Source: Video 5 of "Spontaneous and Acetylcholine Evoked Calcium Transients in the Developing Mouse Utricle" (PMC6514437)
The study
The authors excise the utricle, a vestibular sensory organ, from mice of different postnatal ages and adults, and image intracellular calcium in its sensory epithelium (hair cells, supporting cells, nerve endings), with and without the efferent transmitter acetylcholine.

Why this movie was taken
It is the recording without acetylcholine at postnatal day 8 (P8); a companion movie shows acetylcholine at the same age. Mice are Gad2-G5-tdT, carrying the calcium sensor GCaMP5G (G5) and tdTomato, Cre-dependent. Blue is resting G5 fluorescence (the minimum of each pixel over the sequence); the paper says high resting signal mainly reflects strong reporter expression, typical of type I hair cells. Green is the G5 change (ΔF/F), reporting calcium changes. Single panel, one swept-field confocal plane, 60x water objective, live tissue perfused at 21°C. Methods give 10 frames per second; the printed clock runs 0 to 60 s. Axes are in µm, field roughly 90 µm across.

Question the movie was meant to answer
Without added transmitter, does calcium change in the P8 utricular epithelium, and if so in which cells, when and for how long?

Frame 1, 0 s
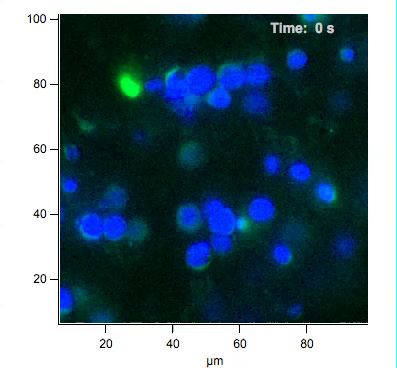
The utricle senses gravity and linear acceleration through hair cells, whose deflected bundles admit cations and depolarize the cell. Voltage-gated channels then admit calcium at the base, driving transmitter release onto afferent endings, which in type I cells form a calyx around the cell body. Supporting cells surround the hair cells, and efferent fibres from the brainstem release acetylcholine onto hair cells and afferents. At P8 this circuitry is still maturing. Here no acetylcholine is added, so any calcium rise must come from the excised tissue itself.

Only some cells report, because G5 expression is Cre-dependent and mosaic. The round profiles with high resting G5, many of them clustered, are probably mostly type I hair cells, and they sit near their minimum calcium. One small cell beside the upper cluster is already strongly elevated, so its transient began before the recording and its onset is unknown. Its resting G5 is hardly visible under the response, which argues against a strongly expressing type I cell; a supporting cell or another hair cell is possible. The immediate neighbours show no comparable rise, so activity is confined to one cell for now. Faint change in a tapered profile nearby and a round cell mid-field is too weak to call signalling, and thin crescents on bright cells could be slight tissue movement.

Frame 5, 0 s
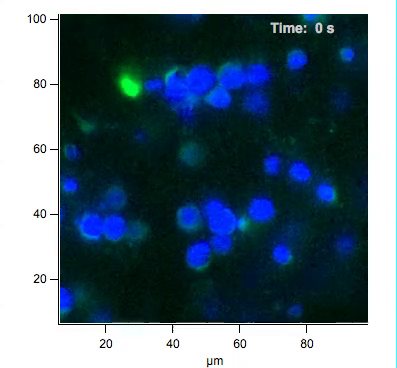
The elevated cell beside the upper cluster still holds high calcium, although its strongest response has shrunk slightly within less than a second. It may be just past its peak, with pumps and exchangers starting to clear calcium faster than it enters. The sensor's own slow unbinding and the 21°C bath would blunt any fast fall, so a brief action-potential-like spike cannot be told from a longer elevation yet.

A cell at the end of the short row across the epithelium also loses some of its weak response, and a small profile against the lower cluster dims a little. These could be tails of small transients. But faint signal fades in many places at once, which fits early bleaching of G5 better than coordinated signalling, since each pixel is compared with its later minimum. The active cell's slight decline could share that cause. No new cell has switched on, and the neighbours remain quiet, so nothing shows calcium spreading between cells.

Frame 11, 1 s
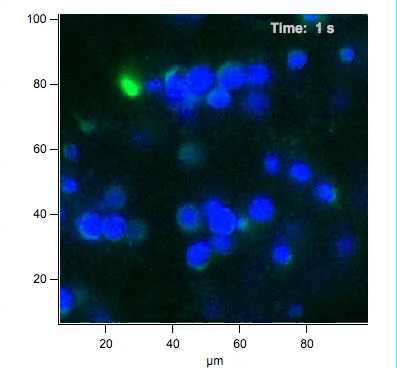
The elevated cell beside the upper cluster is still holding high calcium, and its response is falling only slowly: the saturated core and the weaker rim have both contracted a little, with no sudden drop. GCaMP sensors usually release calcium within roughly a second, more slowly in the cold, so a signal this strong about a second into the recording makes a single brief spike less likely. Continued entry, repeated spikes or slow release from internal stores could each sustain it while pumps and exchangers work against the load. The core is clipped at the top of the display, so a larger fall could be hidden there, and bleaching may still contribute.

Elsewhere, the cell at the end of the short row and the small profile against the lower cluster dim slightly further, without any distinct transient. The strongly expressing, probable type I cells stay near their minimum, and no neighbour has been recruited, so the signal remains confined to one cell.

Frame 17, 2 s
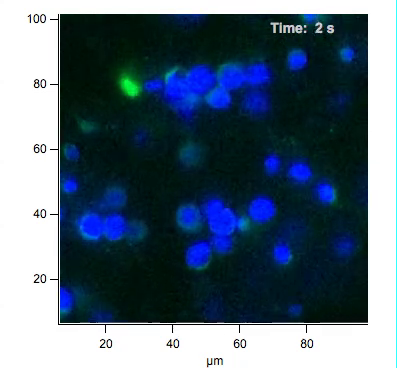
The active cell beside the upper cluster is still bringing its calcium down slowly. Its saturated core narrows and its flanks weaken gradually, with no step up that would mark a fresh burst of entry. Removal, probably by membrane pumps, uptake into stores and mitochondria, seems to be slightly outpacing whatever calcium still comes in. This smooth decline gives no support to repeated large spikes, although small ones could be hidden in the clipped core or smoothed by the sensor. A long elevation fed by store release or sustained entry remains plausible, but cannot be assigned to a mechanism or cell type here.

The faint round cell mid-field and the small profile against the lower cluster show only flicker and perhaps slight fading, so bleaching may still add to the active cell's decline. In the immature cochlea, ATP released by supporting cells can drive calcium waves through neighbours; here, no neighbour has joined in.

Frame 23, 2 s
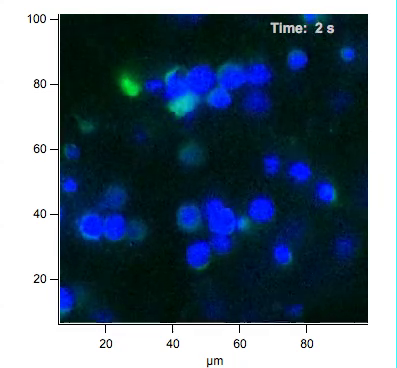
A second cell has now raised its calcium without added acetylcholine, so the P8 tissue can start transients on its own. This cell, on the underside of the upper cluster, stays near baseline for most of the interval. Its G5 response then appears and climbs over about 0.2-0.3 s, still rising at the end. Bleaching cannot produce a rise, and the response fills one cell body with no matching loss at an opposite edge, which argues against movement. So fast a start suits calcium entry through voltage-gated channels, perhaps during a spike as in other immature hair cells, but release from stores is not excluded. Its moderate resting G5 would fit a hair cell with weaker expression, though a supporting cell remains possible.

The first active cell keeps declining smoothly. The reporting cells lying between the two stay quiet, so independent activation is likelier than a spreading wave, although cells lacking G5 could carry a signal unseen.

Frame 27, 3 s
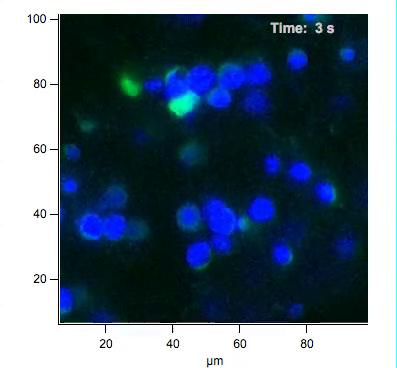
The second cell, under the upper cluster, completes most of its calcium rise and now holds it high. Its G5 response climbs steeply for about 0.2 s, then barely changes over the last 0.2 s. With the start already seen, the upstroke took roughly half a second. Calcium entry or release probably outran removal at first, and the two are now closer to balance. Slow sensor binding in the cold, or display clipping, could also shape this apparent plateau, so one brief spike, a short burst and sustained entry all remain possible.

The response brightens across most of the cell body together, without a resolvable travelling front, and stops sharply at the adjoining strongly expressing cells. That confinement would fit a hair cell, which is normally not coupled to its neighbours, but it decides little: vestibular supporting cells in the first postnatal week are reported to pass calcium signals only modestly between neighbours, despite gap junctions (PMC8455828).

The tissue as a whole begins a slight shift, brightening one edge of many cells, which is far too small to produce this filled response. The first active cell keeps dimming slowly while the second rises, further evidence that the two are on independent time courses.

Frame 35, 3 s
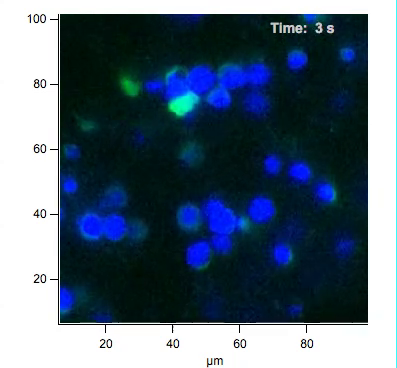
The first active cell, beside the upper cluster, is now clearly clearing its calcium. Its G5 response dims across the whole profile over about 0.8 s, and its core is no longer saturated, so the fall can be read directly. It is larger than the slight fading in other weakly responding cells, so bleaching alone is unlikely to explain it. Extrusion and uptake are probably outpacing a dwindling supply. The elevation has lasted more than 3 s, although its start remains unseen.

The second cell, under the upper cluster, keeps its calcium high throughout, with at most a slight further gain. A single brief spike would probably have begun to fade by now, so this modestly favours continued entry, a spike burst or prolonged store release. Slow sensor unbinding in the cold and a clipped display could still hide an early decline.

Even the reporting cells touching it stay near baseline, so neither response is visibly spreading.

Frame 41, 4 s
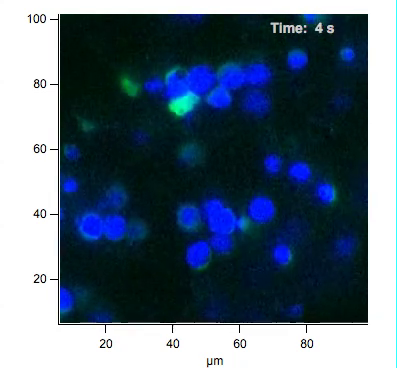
The second active cell, under the upper cluster, is sustaining its calcium rise. Its G5 response has now stayed near its maximum for roughly 1.5 s after the fast upstroke, with only flicker over the last 0.6 s. Calcium supply and removal probably remain close to balance, so a single brief spike is becoming less likely. A spike burst, sustained channel opening or prolonged store release would all fit, and saturation of the display or sensor could still hide smaller changes.

The first active cell continues to clear calcium. Its response weakens and narrows further, most noticeably on the side toward the cluster, while the opposite flank stays brighter. That could reflect uneven removal, but cell thickness or a slight focus change could produce it too. The decline over seconds is slower than G5 unbinding alone would usually allow, so residual entry or slow extrusion probably shapes it.

No third cell joins, and the neighbouring reporting cells remain near baseline.

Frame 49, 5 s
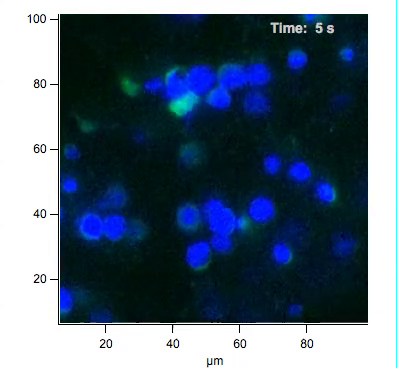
The second active cell, under the upper cluster, is starting to bring its calcium down. After about 2 s near maximum, its G5 response slips over the last second by roughly a quarter, with the bright area shrinking and the body dimming while remaining far above baseline. Removal probably now exceeds a weakening supply, as if a spike burst, open channels or store release were winding down. The earlier clipping at the top of the display may hide when this decline really began, so the turn could have come somewhat sooner than it appears.

The first active cell keeps clearing calcium more slowly, now nearly 5 s into the recording and still above baseline. Its tail shows no renewed rise, which suggests one long transient ending rather than repeated firing. If the second cell follows the same course, both would be multi-second events, unlike single brief spikes.

Neighbouring reporting cells stay near baseline, even those touching the second cell after a sustained high-calcium period, which further weakens the case for spread between cells.

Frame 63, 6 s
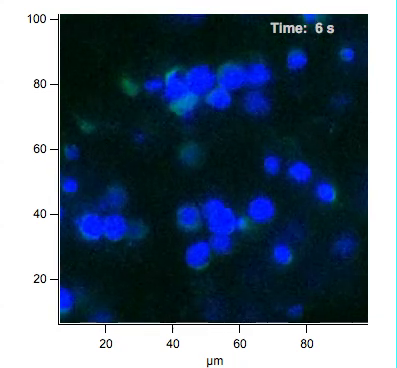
The second active cell, under the upper cluster, is now clearly clearing its calcium. Its G5 response falls smoothly over just over a second, from bright to only moderately above baseline, which confirms the decline suspected earlier and makes a fresh burst of entry unlikely. Its transient has so far lasted just over 4 s: a rise of about half a second, roughly 2 s near maximum, then a slower fall. That shape fits a supply that stayed on and then closed down, such as a spike burst or prolonged store release, leaving pumps and uptake to remove the load. The fall could partly reflect slow sensor unbinding in the cold, so true calcium may be dropping faster.

As the response fades, the cell's moderate resting G5 shows through, supporting weaker reporter expression than its neighbours, though not settling its type.

The first active cell fades only a little further, its tail still above baseline. No other cell starts a transient.

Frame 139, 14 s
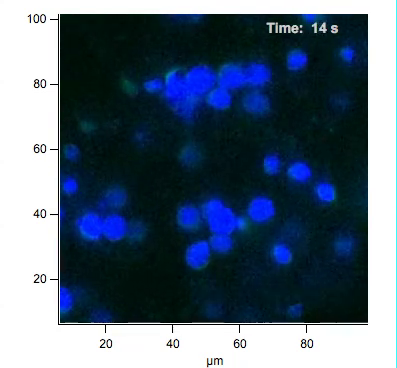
The second active cell, under the upper cluster, has now cleared its calcium. Its G5 response is mostly gone by about 8 s and near baseline by about 9 s, leaving its resting G5 visible. The whole transient therefore lasted about 6-7 s, and it does not restart by 14 s. Clearance within seconds suggests that pumps, exchangers and stores still work well here, even in the cold.

The first active cell has also finished most of its decline by about 9 s. What remains sinks at about the same shallow pace as several faint cells that never fired, so bleaching or a slow focus change explains this tail as well as lingering calcium does.

A faint but definite calcium rise appears below the upper cluster at about 7.5 s, peaks near 8.7 s and is gone by 10.5 s. It has no clear resting G5 of its own, so it could be a small transient in a weakly expressing or out-of-focus cell, a supporting-cell process or a nerve ending. The probable type I cells show no transient, so spontaneous activity at P8 looks sparse so far.

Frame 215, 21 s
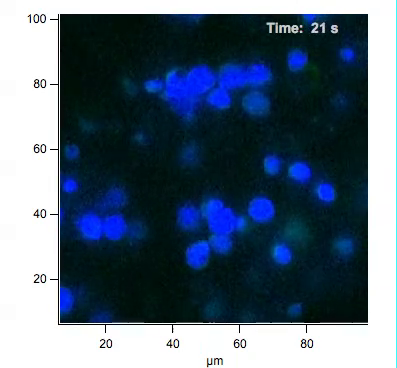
New faint calcium rises appear at separate sites while the two main responders stay quiet. At the lower edge of the moderately expressing cell under the upper cluster, a weak G5 response starts at about 13.8 s, peaks near 15 s and is gone by 17 s. A thin streak beside an isolated cell near the upper cluster turns on quickly at about 18.5 s, peaks near 20 s and is still present at 21 s. Neither site has clear resting G5 of its own, so a fine supporting-cell process, a nerve ending or an out-of-focus cell all remain possible.

A third cell, between the row of three cells and the lone strongly expressing cell below it, gains signal far more slowly, climbing through the whole interval without a sharp onset. A slow trickle of entry or store release could do this, but many neighbouring cells also creep upward, so part of it is probably a gradual focus change. Its blurred outline suggests a cell partly out of the focal plane.

The first active cell's faint tail keeps sinking, and its own weak resting G5 now shows. The probable type I cells give no distinct transient.

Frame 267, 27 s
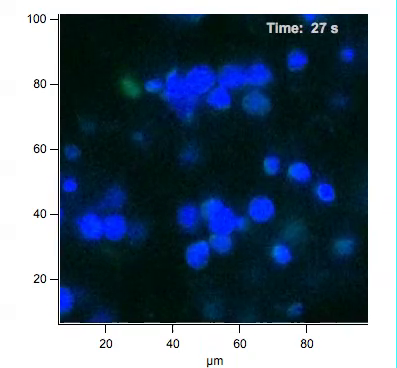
The first active cell, beside the upper cluster, is raising its calcium again, so its activity recurs without added acetylcholine. Its G5 response creeps up from about 25 s, then climbs clearly across the cell body by 27 s, though still well short of its opening level. Bleaching cannot cause this, and the rise fills the body without the paired bright and dark edges that movement gives. The earlier suggestion of one long transient rather than repeated firing now holds only for the first few seconds: this cell can restart after more than 20 s. Recovery of stores or membrane excitability could set that pause, but one repeat cannot establish a rhythm.

The third cell, between the row of three and the lone bright cell, reaches its maximum at about 23-24 s and then only begins a slow fall, still clearly elevated at 27 s. A rise and fall this gradual is unlike the other transients, and focus change remains a partial explanation. The thin streak near the isolated cell fades by about 23.5 s, having lasted roughly 5 s, too long and coherent for noise. A faint branched streak starts to rise at about 26 s beside the bright pair of cells near the field edge. The probable type I cells stay quiet.

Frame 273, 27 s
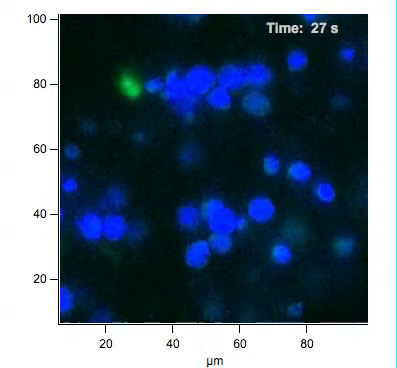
The first active cell, beside the upper cluster, is now in the main upstroke of its second calcium transient. Its G5 response strengthens in nearly every frame over about 0.6 s, with no pause or partial fall, and brightens along the whole body without a visible front. Supply is clearly outrunning removal. The steep phase follows more than a second of slow creep, so this rise is slower than the roughly half-second upstroke of the second cell. A train of small spikes summed by the sensor, or store release that builds on itself, would fit better than one brief spike, although slow G5 kinetics blur that distinction.

The response is still weaker than at the opening of the recording and shows two brighter regions, which might be cytoplasm either side of a nucleus, but this is a guess.

The strongly expressing cell next to it stays near baseline, so the recurrence is confined to one cell within the cluster. Far from it, the faint streak beside the bright pair of cells near the field edge also strengthens. It has no resting G5 of its own, and nothing visible connects the two sites, so their overlap in time may be chance. The third cell remains elevated and falls only slowly.

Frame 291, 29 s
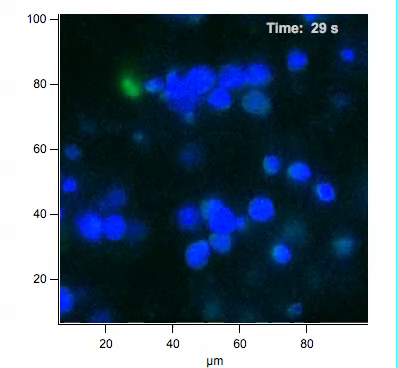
The first active cell, beside the upper cluster, has passed the peak of its second calcium transient and is starting to clear the load. Its G5 response stays near maximum from about 27.5 to 28 s, then dims gradually to 29 s, though it remains well above the faint tail it had before. Supply probably fell away soon after the upstroke, letting pumps and uptake overtake it.

This peak is not saturated on the display, so its rounded shape is not produced by clipping. The steep part of the rise took about 1 s and the peak was held only briefly, unlike the second cell, which held its calcium high for about 2 s. The peak is also weaker than the opening response, so the cell does not repeat a fixed-size event. A shorter spike train or a smaller store release could explain that.

The strongly expressing cell beside it still does not respond. The streak beside the bright pair of cells peaks at about 27.5 s and fades by 29 s, a transient of roughly 3 s. At the field margin next to that pair, another small domain rises from about 27 s, peaks near 28 s and starts to fade, and a second one just beginning beside it is only faint. The third cell continues its slow decline.

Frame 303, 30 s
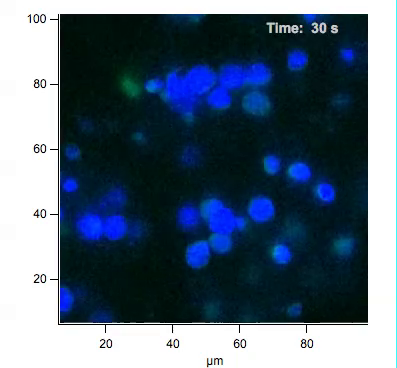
The first active cell, beside the upper cluster, is now clearing most of the calcium from its second transient. Its G5 response falls smoothly over about 1.2 s, from bright to weakly above baseline, with no pause or rebound that would mark renewed entry. The source has probably shut down, leaving pumps, exchangers and uptake into stores to dominate, although slow G5 unbinding in the cold could make the fall look slower than it is.

The cell body dims together and its two brighter regions even out, so no local site visibly keeps feeding calcium. The event has lasted about 4 s so far. Between matched levels it falls in roughly two-thirds of the time the opening response needed, so this cell can clear calcium within seconds and the opening event probably carried a larger load or a lingering supply.

The strongly expressing cell next to it changes only within flicker. At the field margin beside the bright pair of cells, the first small domain is fading while the second, next to it, keeps gaining calcium. Both are cut by the edge of view, so they could be two cells or parts of one, and no front can be traced between them.

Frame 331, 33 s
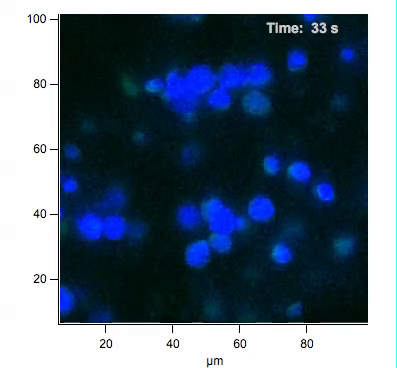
The first active cell, beside the upper cluster, is finishing its second calcium transient. Its G5 response loses most of what was left by about 31-32 s, then fades only slightly to 33 s, leaving a faint cell body with no rebound. A fast fall that flattens into a shallow tail is what clearance should produce when pumps and exchangers have less calcium to remove as the cell nears rest, although slow sensor unbinding and bleaching may add to the last part. Counted from its start near 26 s, this transient has lasted about 6-7 s, close to that of the second cell, so multi-second events recur in more than one cell here.

The strongly expressing cell next to it stays near baseline, and so does the second cell, which has not repeated. At the field margin, beside the bright pair of cells, a weak calcium rise that began at about 28-29 s continues to build and is near its maximum at 33 s. Its climb over several seconds is much slower than either main responder's, which would fit store release or a slow trickle of entry. It has little resting G5 and is cut by the edge of view, so its cell type cannot be judged.

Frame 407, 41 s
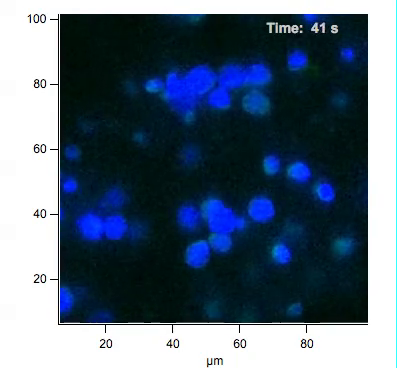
The first active cell, beside the upper cluster, has returned its calcium to near rest after the second transient. The last of its G5 response fades between 33 and about 36-37 s, leaving mostly weak resting G5, and it does not restart by 41 s. Pumps, exchangers and stores have therefore probably cleared this load almost fully, back to the level the cell held before the event. Counting this faint tail, the event lasted about 10 s, although bleaching and slow sensor unbinding may lengthen it.

The weak response at the field margin, beside the bright pair of cells, falls away from about 37 s and is gone by 40 s, so that site stayed elevated for roughly 10 s, the longest of the faint events.

A faint streak switches on again at about 40.4 s beside the isolated cell near the upper cluster, at the same place where one appeared at 18-23 s. The return marks a real structure that fires repeatedly, perhaps a fine process of a supporting cell or a nerve ending, but its identity remains open. The isolated cell itself, the second cell and the probable type I cells give no distinct transient.

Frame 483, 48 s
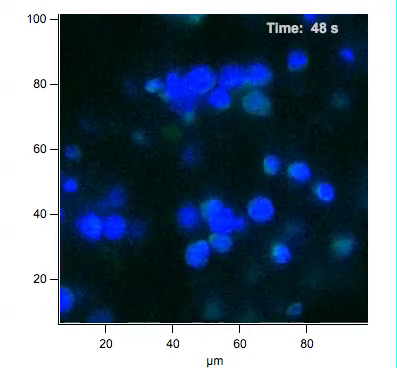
Calcium now rises in the spaces between the strongly expressing cells. From about 44.3 s a G5 response fills a wedge between the upper cluster and the moderately expressing cell beneath it, extending along that cell's flank to its lower edge, where the small event at 14-17 s occurred. It peaks at about 45.6 s and is nearly gone at 48 s, so it is briefer than the earlier cell-body transients. Its shape, following the gaps, suggests a supporting-cell process or nerve ending; a calyx is a candidate, since large responses wrapping strongly expressing cells have been read as calyces in this mouse line under ATP (PMC8455828). An out-of-focus cell is also possible.

Two fainter responses follow: a streak beside the bright pair of cells near the field edge, peaking at 47 s, and a patch below the upper cluster, rising from 46.5 s and still present at 48 s. Both return to sites that were active before, at about 27 s and 9 s, which marks fixed structures rather than noise. The clustering in time could reflect a diffusible signal such as ATP, but no front links the sites and they did not fire together earlier, so coincidence is equally possible.

The streak beside the isolated cell fades by about 46 s. The first active cell and the probable type I cell bodies stay quiet.

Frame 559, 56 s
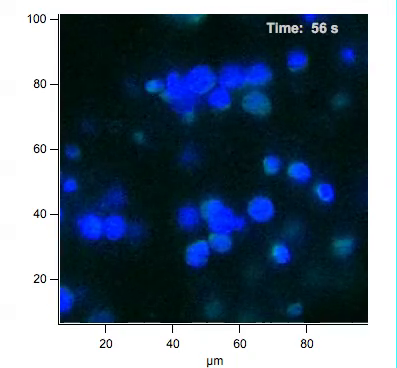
The tissue returns almost to calcium rest after one more faint event. The patch below the upper cluster is nearly gone by 50 s, so it lasted about 3-4 s. At about 48.5 s a weak G5 response starts at the lower edge of the moderately expressing cell under the same cluster, peaks near 49.5 s and fades by about 52-53 s. It lies outside the round cell body and has no clear resting G5 of its own, so a supporting-cell process, a nerve ending or an out-of-focus cell are all possible.

This is at least the third rise at that spot: it was active at 14-17 s, and the wedge response at 45-46 s reached it along the same flank of the cell. One structure along this flank that fires again within about 4 s is therefore plausible. The wedge itself does not relight, so the later event may involve only part of that structure, or a second one beside it.

From 53 to 56 s no cell starts a transient, and the probable type I cell bodies show none. Without added acetylcholine, activity therefore stays sparse, brief and local, though some sites repeat.

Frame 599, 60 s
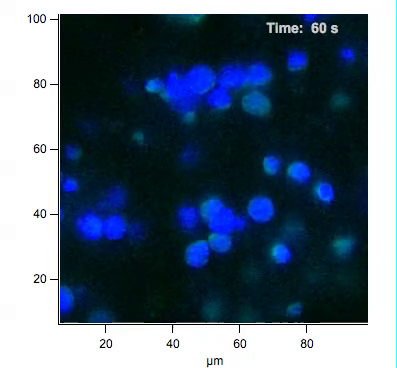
The epithelium ends the recording close to calcium rest. Between 56 and 60 s both clearly active cells stay near baseline, and the reporting cells vary only within flicker. One faint calcium rise occurs at about 57-60 s, peaking near 58 s, in a spot without clear resting G5 away from the reporting cells, perhaps a weakly expressing cell or a process.

Over the minute, without added acetylcholine, two cells made clear transients lasting several seconds, and one of them repeated after more than 20 s. Weaker events, most of them lasting 3-6 s, occurred in faint cells or processes, and several of those sites fired twice or more. Such isolated timing suggests that each site triggers itself, probably through its own excitability or store release, rather than following a shared wave. Residual transmitter from cut efferent endings, or ATP, cannot be excluded.

The probable type I cells never responded clearly. Large potassium conductances, which type I cells acquire as they mature, could keep some from depolarizing, but that is a guess, and some type I cells still lack this conductance between P5 and P10 (PMC11614384). Because each pixel is compared with its own minimum, a steady calcium elevation would also look like rest.

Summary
The utricle's hair cells turn head tilt and acceleration into transmitter release through calcium entry, while supporting cells surround them and efferent fibres can modulate them with acetylcholine. In this P8 tissue, a few cells and small domains raised calcium without added acetylcholine. The cell beside the upper cluster was already high at 0 s, had mostly cleared by 9 s, and fired a weaker second transient that steepened after 26 s, peaked near 28 s and had mostly cleared by 33 s. The cell under the cluster rose within about half a second from 2 s, stayed high for roughly 2 s and cleared by 9 s. Fainter events were scattered from 7 to 60 s, some in gaps between cells, and several returned to the same site. Voltage-gated entry or store release probably supplied the calcium, and pumps and uptake removed it. The strongly expressing, probable type I cells gave no distinct transient, and no spread was visible. Slow gains in many reporting cells mean that "at rest" needs caution.

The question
Yes: calcium changes without added transmitter, and the movie shows this clearly. The frames at 0 and 3 s show the two main responders, 14 s shows both nearly cleared, 30 s shows the first cell finishing a repeat, and 60 s shows neither active. The two transients with visible onsets lasted about 6-10 s, counting faint tails; the opening event has no visible onset. Most fainter events lasted about 3-6 s and one at the field margin about 10 s. Which cell types responded is answered only partly: weak or moderate resting G5 argues against strongly expressing type I cells, but type II or immature hair cells, supporting cells and nerve endings remain possible. In the companion acetylcholine movie, which shows the same field, a strongly expressing cell at the end of the upper cluster responds strongly, so its silence here is not an inability to signal. One field and one minute cannot establish a typical rate.

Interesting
1. The first cell repeated after more than 20 s with a smaller, faster-ending response. Store refilling or recovering excitability could set the pause and size. The repeat is certain, its cause is not. Longer recordings with calcium-channel block, store depletion or patch clamp could separate these.

2. Faint sites also repeat: the patch below the upper cluster at 9 and 48 s, the streak by the isolated cell at 20 and 42 s, the streak by the bright pair at 27 and 47 s, and the lower edge of one cell at 15, 45 and 49 s. They are probably fixed structures such as supporting-cell processes, calyces or other nerve endings. Several fired between 44 and 52 s, perhaps answering a shared signal such as ATP, but the same sites fired separately earlier. Cell-type-specific sensors, volume imaging and purinergic blockers would test this.

3. From about 4 s, many strongly expressing cells gain signal slowly while several faint cells fade, and a shared ripple every 7-8 s moves the two groups in opposite directions. Slow calcium shifts could contribute, but focal drift and small tissue movement explain both far better. The rise and fall of the third cell over about 20 s must be read with the same caution. The tdTomato signal, if recorded alongside G5, would distinguish them.

